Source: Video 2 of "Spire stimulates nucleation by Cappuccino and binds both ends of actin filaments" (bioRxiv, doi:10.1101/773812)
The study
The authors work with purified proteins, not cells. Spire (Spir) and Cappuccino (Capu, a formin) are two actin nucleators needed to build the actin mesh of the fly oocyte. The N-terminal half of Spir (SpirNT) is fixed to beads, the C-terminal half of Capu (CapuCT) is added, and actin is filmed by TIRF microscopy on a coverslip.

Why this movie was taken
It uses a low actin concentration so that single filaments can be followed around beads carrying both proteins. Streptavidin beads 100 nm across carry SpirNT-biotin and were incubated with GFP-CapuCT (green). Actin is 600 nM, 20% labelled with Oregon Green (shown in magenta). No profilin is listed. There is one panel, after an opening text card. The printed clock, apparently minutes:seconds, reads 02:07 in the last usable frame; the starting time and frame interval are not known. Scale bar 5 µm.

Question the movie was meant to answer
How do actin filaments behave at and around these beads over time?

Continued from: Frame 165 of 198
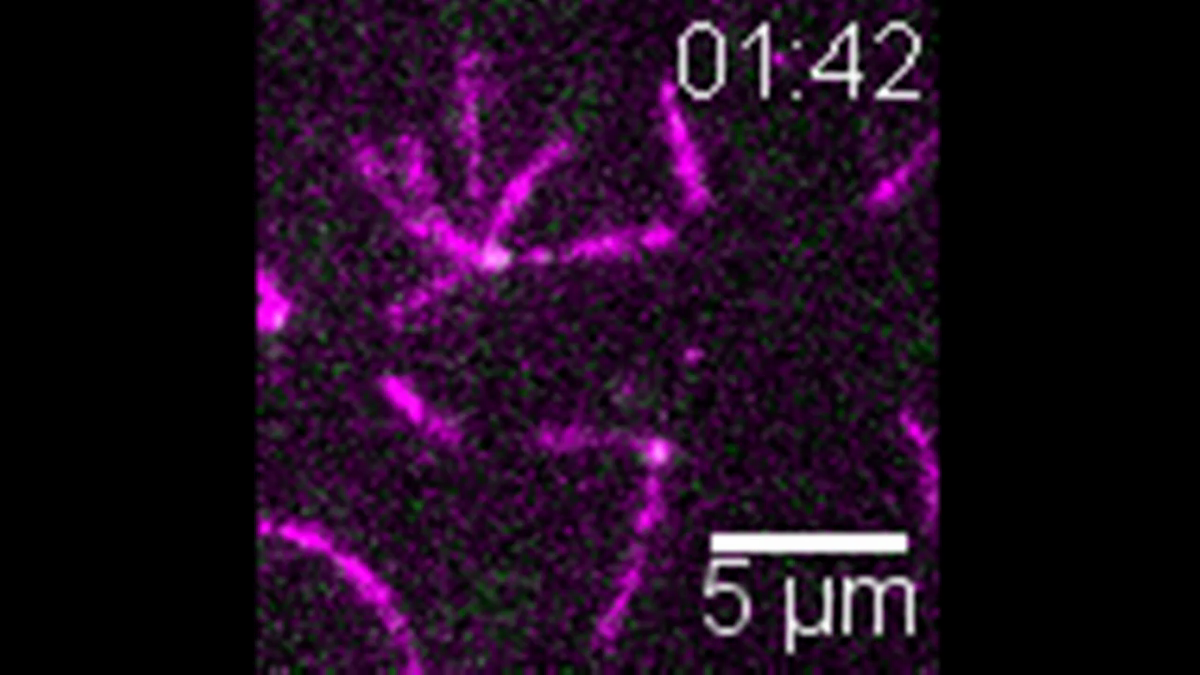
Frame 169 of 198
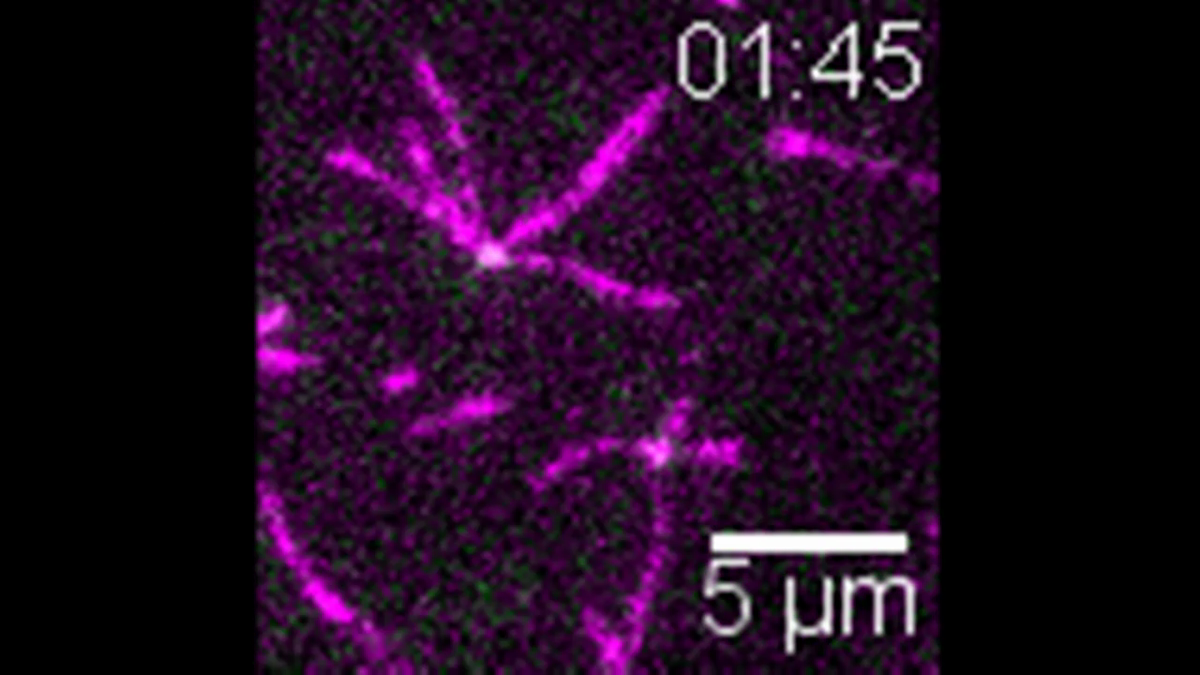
The beads keep most of their filaments while those filaments pivot and tilt. At the lower bead, a right-hand arm about 2 µm long is visible by 01:45, beside a shorter upward stub. This favours tilt out of the TIRF layer over loss for the short, faint arm missing at 01:42, although it could be a different filament. Both are much shorter than the arm that left this side at 01:32 to 01:35, so they are other filaments, probably started or captured later. The upper bead's dim upward arm now traces back to the hub, so it probably belongs there.

That bead's upper-right arm jumps from about 3.5 to 6 µm within a second or two, far too fast for subunit addition. A free rod about 3 µm long vanishes from beside it at the same time, so the two probably overlap or lie end to end; annealing, or an arm settling flat, is possible but untested. The lower-left arm is missing from 01:44, through tilt, overlap or release.

The V at the lower bead's longest tip probably reflects another crossing filament. CapuCT stays at both hubs.

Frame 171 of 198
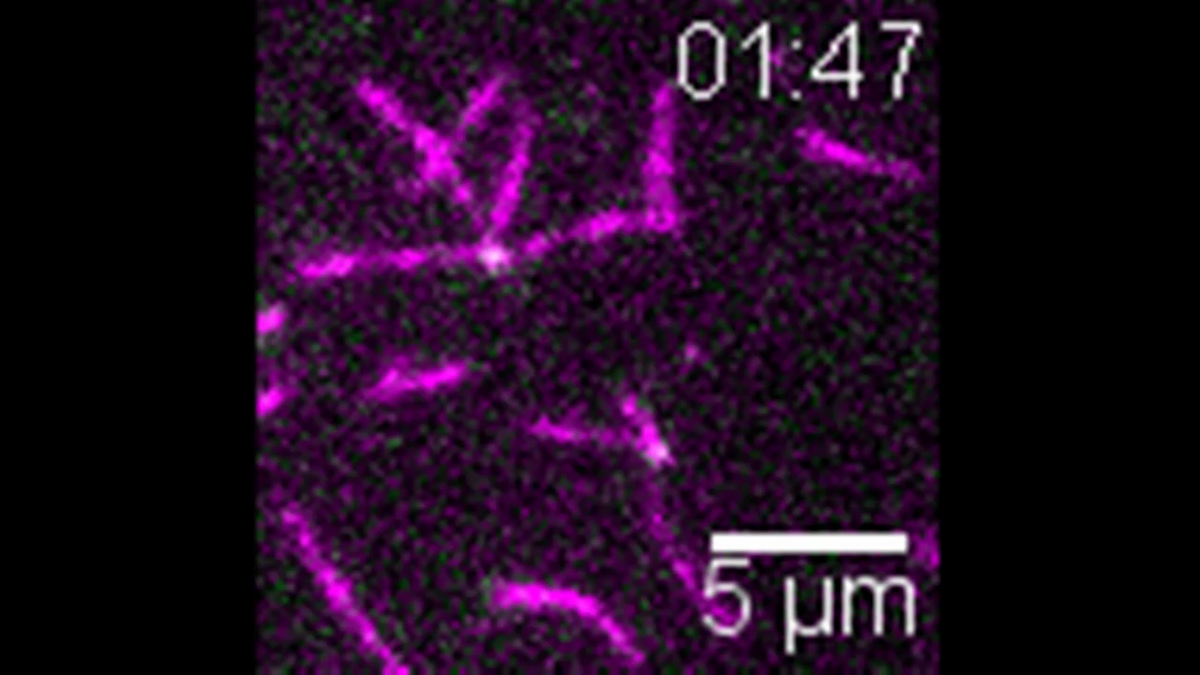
The upper bead keeps its filaments pivoting at the hub, and the suspected tip-to-tip join proves not to be a smooth, continuous filament. The 6 µm upper-right arm of 01:45 no longer exists. A rod just over 3 µm long now meets the tip of the right-hand arm at nearly a right angle, too sharp a corner for one relaxed actin filament, so overlap with a free filament fits better than annealing. Lengths support this: the 3.5 µm arm probably swung upward, while the lower-right arm, still about 5 µm long, rose into its place. The two longest left-hand arms can also be matched by length. A spur on the upper-left bundle may be a shorter bound arm or another passing filament.

At the lower bead, a curved filament about 4 µm long now lies clear of the downward arm, supporting my crossing explanation for the V. The right-hand arm is missing; it may have swung into the brighter upward stub, tilted away or detached. CapuCT stays at both hubs, and two seconds are too short to reveal growth.

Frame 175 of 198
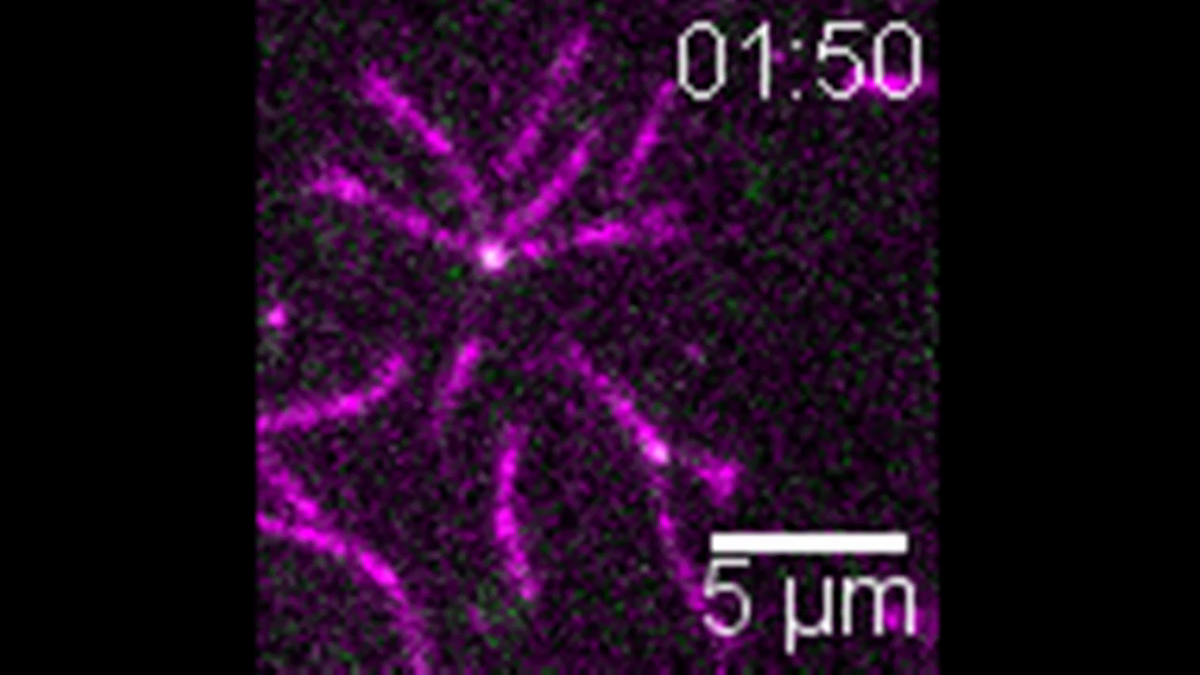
The beads keep their own filaments while those meeting the arm tips move off again. The rod cornered against the upper bead's right-hand arm still touches it at 01:49, but by 01:50 it lies about 1 µm clear as the arm swings down. Their separate movement supports contact or overlap between two filaments and argues against annealing. The two left-hand arms nearly merge at 01:49 and then fan apart, as filaments pivoting at the hub would. A rod of nearly 4 µm lies above the upward arm with no visible base; it is probably the free filament seen there at 01:49, though a tilted arm could look similar.

The lower bead's right-hand arm is back by 01:49, with the upward stub still beside it, so the two are separate short filaments and the arm's absence at 01:47 was probably tilt or overlap, not detachment. The left arm briefly ends in a V, then shows as one arm about 3.5 to 4 µm long, perhaps overlapping the former upward stub. CapuCT stays at the hubs.

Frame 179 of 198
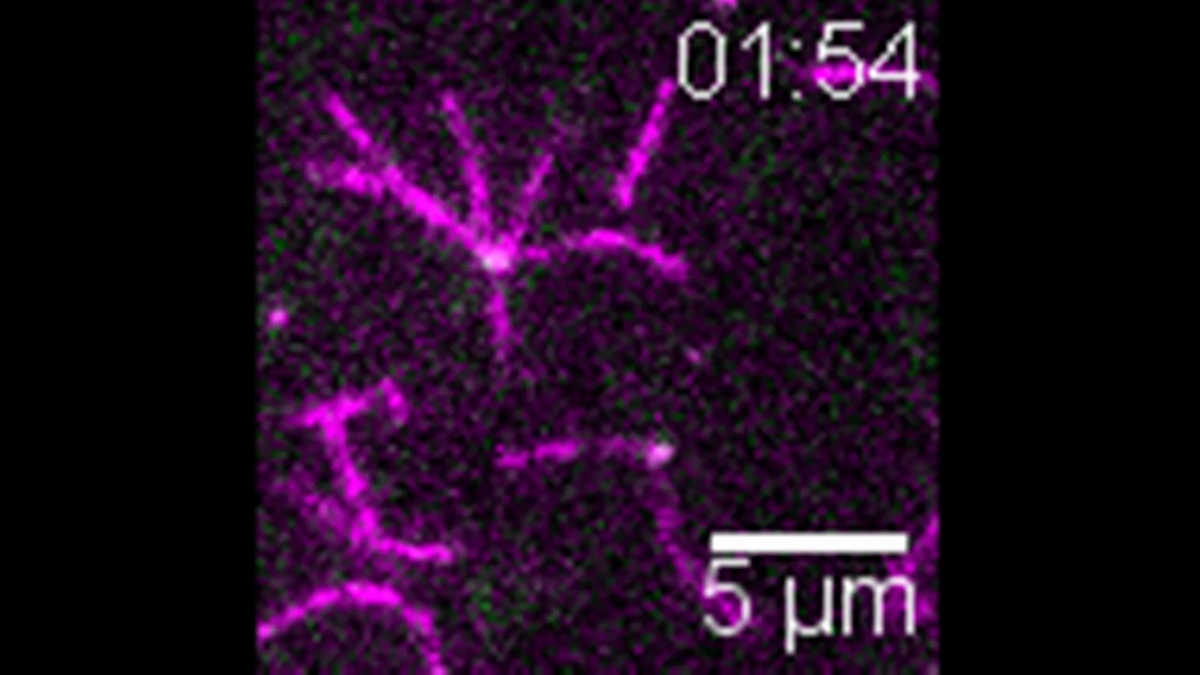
The beads keep their filaments as nearby arms swing together and part. The upper bead's two left-hand arms, separate at 01:50, lie side by side at 01:52 and share one bright stretch at 01:54 before their tips diverge. This Y is overlap rather than branching, since both arms were already near their present lengths of 5 to 6 µm. The right-hand arm, a little over 5 µm long, bows one way and then the other within two seconds, as a thermally bent filament would.

A downward segment at 01:50, whose far end lies about 4.5 µm from the upper hub, traces back to CapuCT by 01:54. It may be the lower-left arm missing since 01:44, which would favour tilt over release, though another arm could have swung there. A bright crosswise rod meets an upper arm at 01:52 and is gone by 01:54, so it was probably a free filament overlapping it.

The lower bead keeps its left and downward arms, but its right-hand arm is again missing, perhaps through tilt. CapuCT remains at both hubs.

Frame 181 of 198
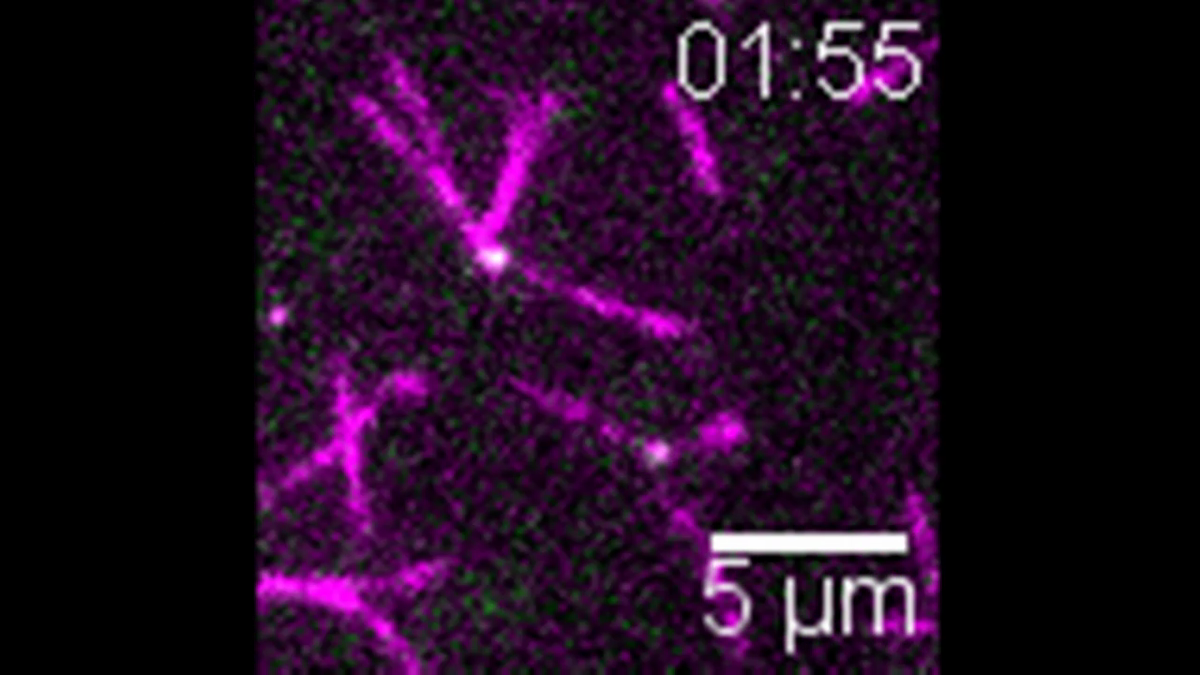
The beads keep their clearly identifiable arms while thermal motion reshuffles them in about a second. The upper bead's upward arm, a little over 4 µm long, probably swung over to lie along the shorter upper-right one. They now form one thick bundle of the same length with a frayed tip, while the two long left-hand arms stay paired and rotate upward. The right-hand arm straightens from its bow at nearly the same contour length, about 5 µm, as expected if one filament flexes rather than grows.

The downward arm at that hub is missing, through tilt, overlap or release; no departing rod can be traced to it. At the lower bead, a right-hand arm of roughly 2 µm is back, again favouring tilt over loss, and the 4 µm left arm pivots by about 30°.

Free filaments nearby rearrange from a bent chain into a cross, supporting overlap rather than stable junctions. CapuCT stays at both hubs.

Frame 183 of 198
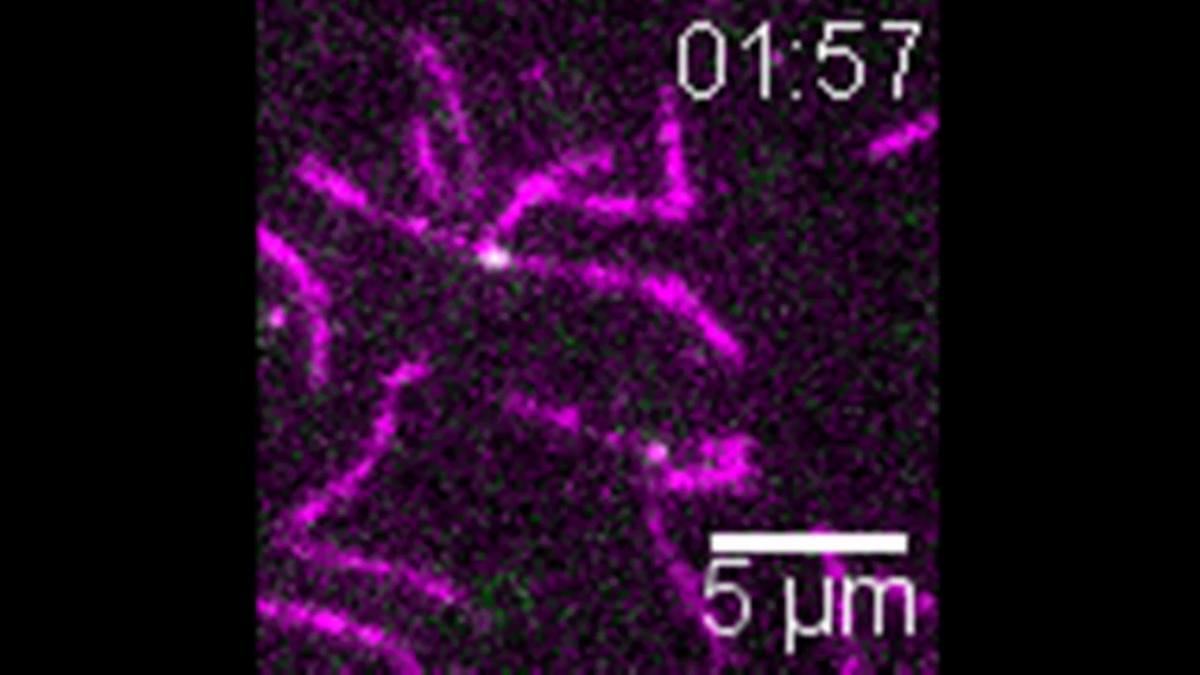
The beads hold their filaments near the hub while the outer parts bend, separate and touch other filaments. The thick upper-right bundle on the upper bead splits about 2 µm from CapuCT into two arms, one about 4 µm long and the other a little longer, which supports two bound filaments lying together at 01:55. The longer one meets an upright rod at nearly a right angle. That rod is close to the length of the free rod nearby at 01:55, so another transient contact is likely.

The two left-hand arms fan apart at roughly their former lengths, although the steeper one fades before reaching the hub. The right-hand arm now seems to reach about 7 µm from 5 µm within two seconds, far too fast for polymerisation; a free filament overlapping its bright bend, or the arm settling flat, is more plausible.

At the lower bead, the right-hand arm is doubled, probably because the right-hand and upward short filaments seen separately at 01:49 now lie close together, though one filament blurred by motion would look similar. The downward arm shows more fully.

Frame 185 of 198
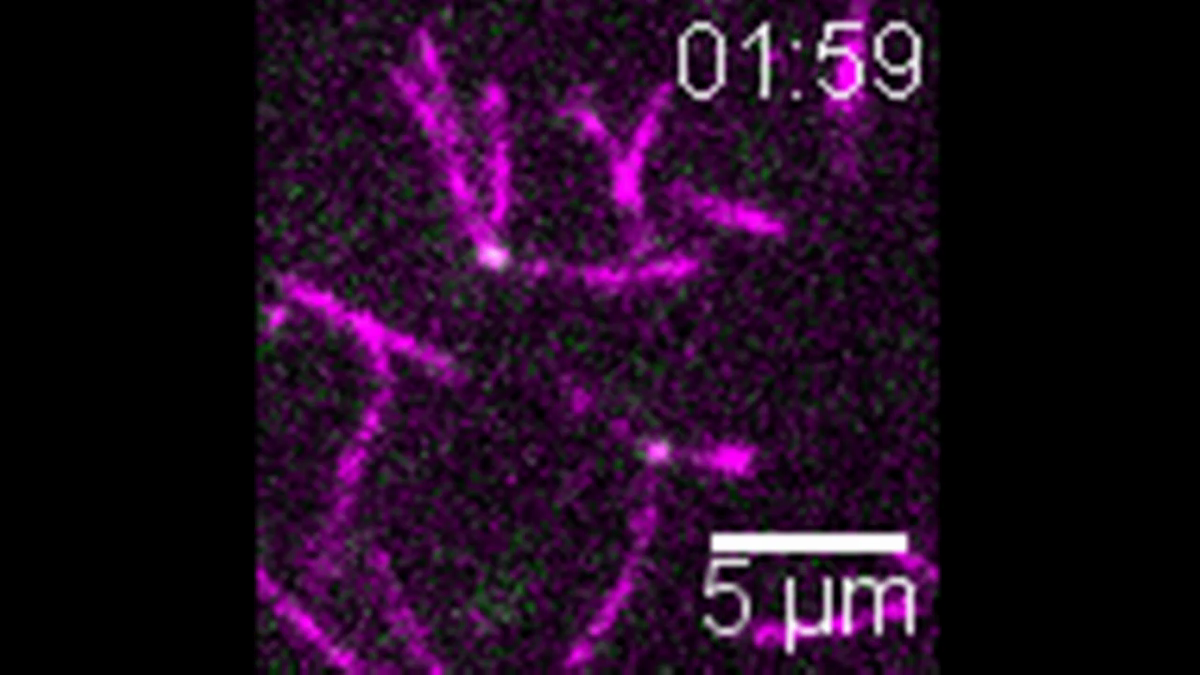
The beads keep most of their filaments pivoting as outer contacts come apart. The upper bead's right-hand arm is back to a little over 5 µm, and a free rod of about 3 µm lies clear of it, so its 7 µm reach at 01:57 was probably overlap rather than growth. The two left-hand arms swing up into a narrow pair of about 5 and 6 µm; both now trace to CapuCT, so the steeper one's missing base was probably tilt.

The upper-right bundle is gone. One member probably became the 4 µm upward arm. The other may lie beneath it, have tilted away, or have been released into the Y of filaments now separate from the hub, but its path was not recorded. One limb of that Y matches the former upright rod in length.

At the lower bead, the downward arm swings leftward and shows about 6 µm, the left arm fades to specks, probably by tilt, and the doubled right-hand arm merges into one thick rod.

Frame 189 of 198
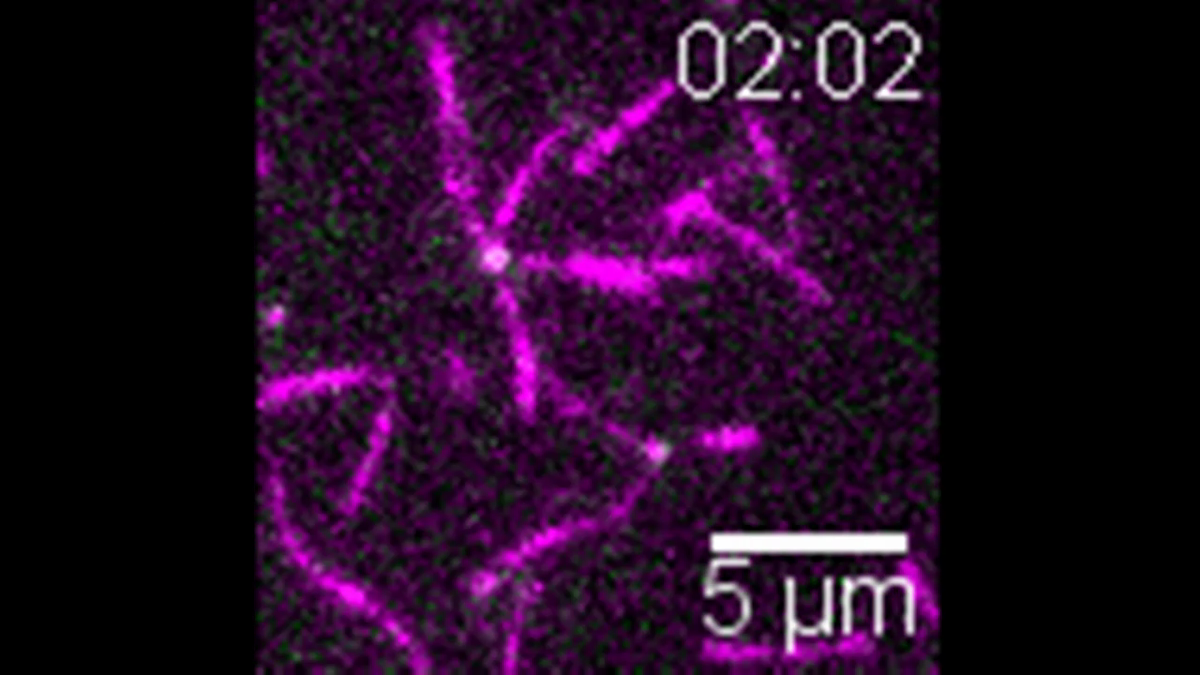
The beads keep recovering arms that had dropped from view, so thermal tilting probably explains most apparent losses on the upper bead. By 02:02 it again has a downward arm about 4 µm long, close to the one missing since 01:55. Tilt out of the TIRF layer therefore fits better than release, though another arm could have swung there. The paired left-hand arms close into one line about 6 µm long, and the upward arm swings right and curves.

At 02:00 the right-hand arm dips and its tip meets an upright free filament. By 02:02 it is clear, still 5 to 5.5 µm long, with a thickened middle that may be a second, shorter filament, perhaps the missing bundle member.

At the lower bead, the left arm becomes faintly visible again, while the downward arm sweeps left and bends at about 6 µm. Nearby, the Y of free filaments comes apart, supporting overlap rather than branching. CapuCT stays at both hubs; three seconds show no measurable growth.

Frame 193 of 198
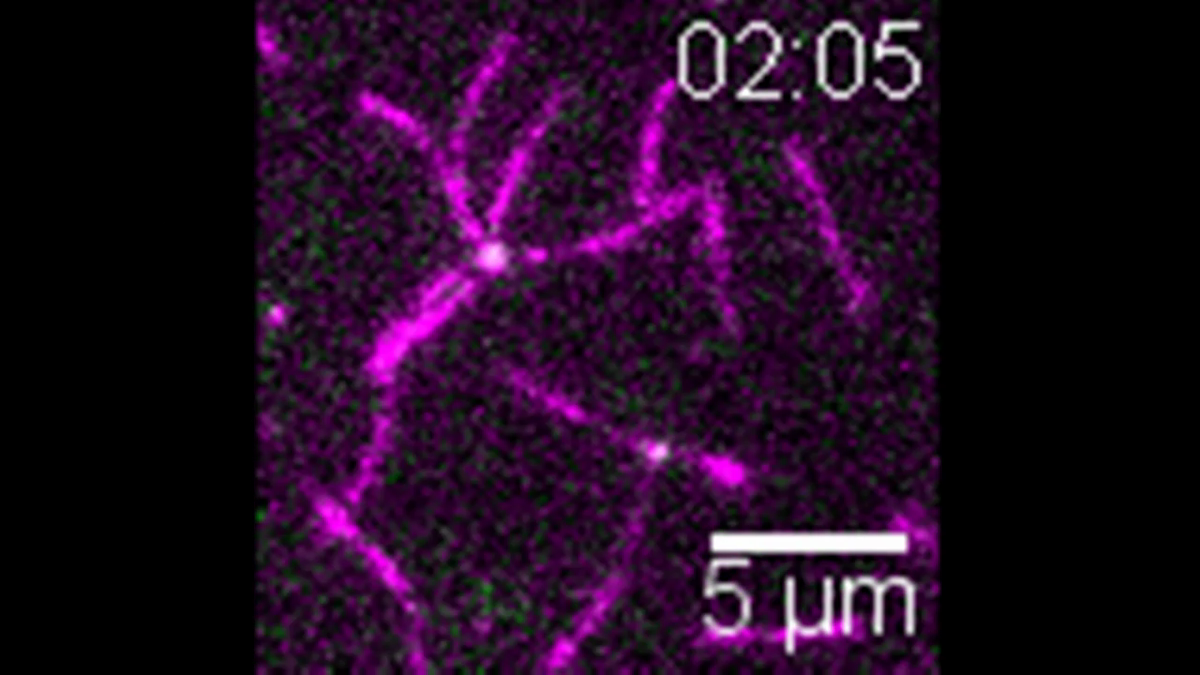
The upper bead holds about six filaments that pivot independently at the hub, matching the count at 01:27 and weakening my passer-by explanation for the sixth. The left-hand pair, merged at 02:02, loosens by 02:04 and diverges about 2 µm from CapuCT by 02:05. Its limbs are still roughly 5 and 6 µm long, so this is separation rather than branching.

A lower-left arm appears at 02:04, apparently 6 µm long, then lies beside the downward arm as a double strand about 4 µm long. Its earlier outer portion was probably an overlapping free rod; likewise, the segment now continuing from the bundle tip resembles a free filament seen nearby at 02:04. The right-hand arm has lost its thick middle, favouring motion blur or a filament passing over it, and its tip region meets two free filaments.

At the lower bead, the left arm brightens again to about 4.5 µm, supporting tilt, and the downward arm swings straighter. CapuCT stays at both hubs.

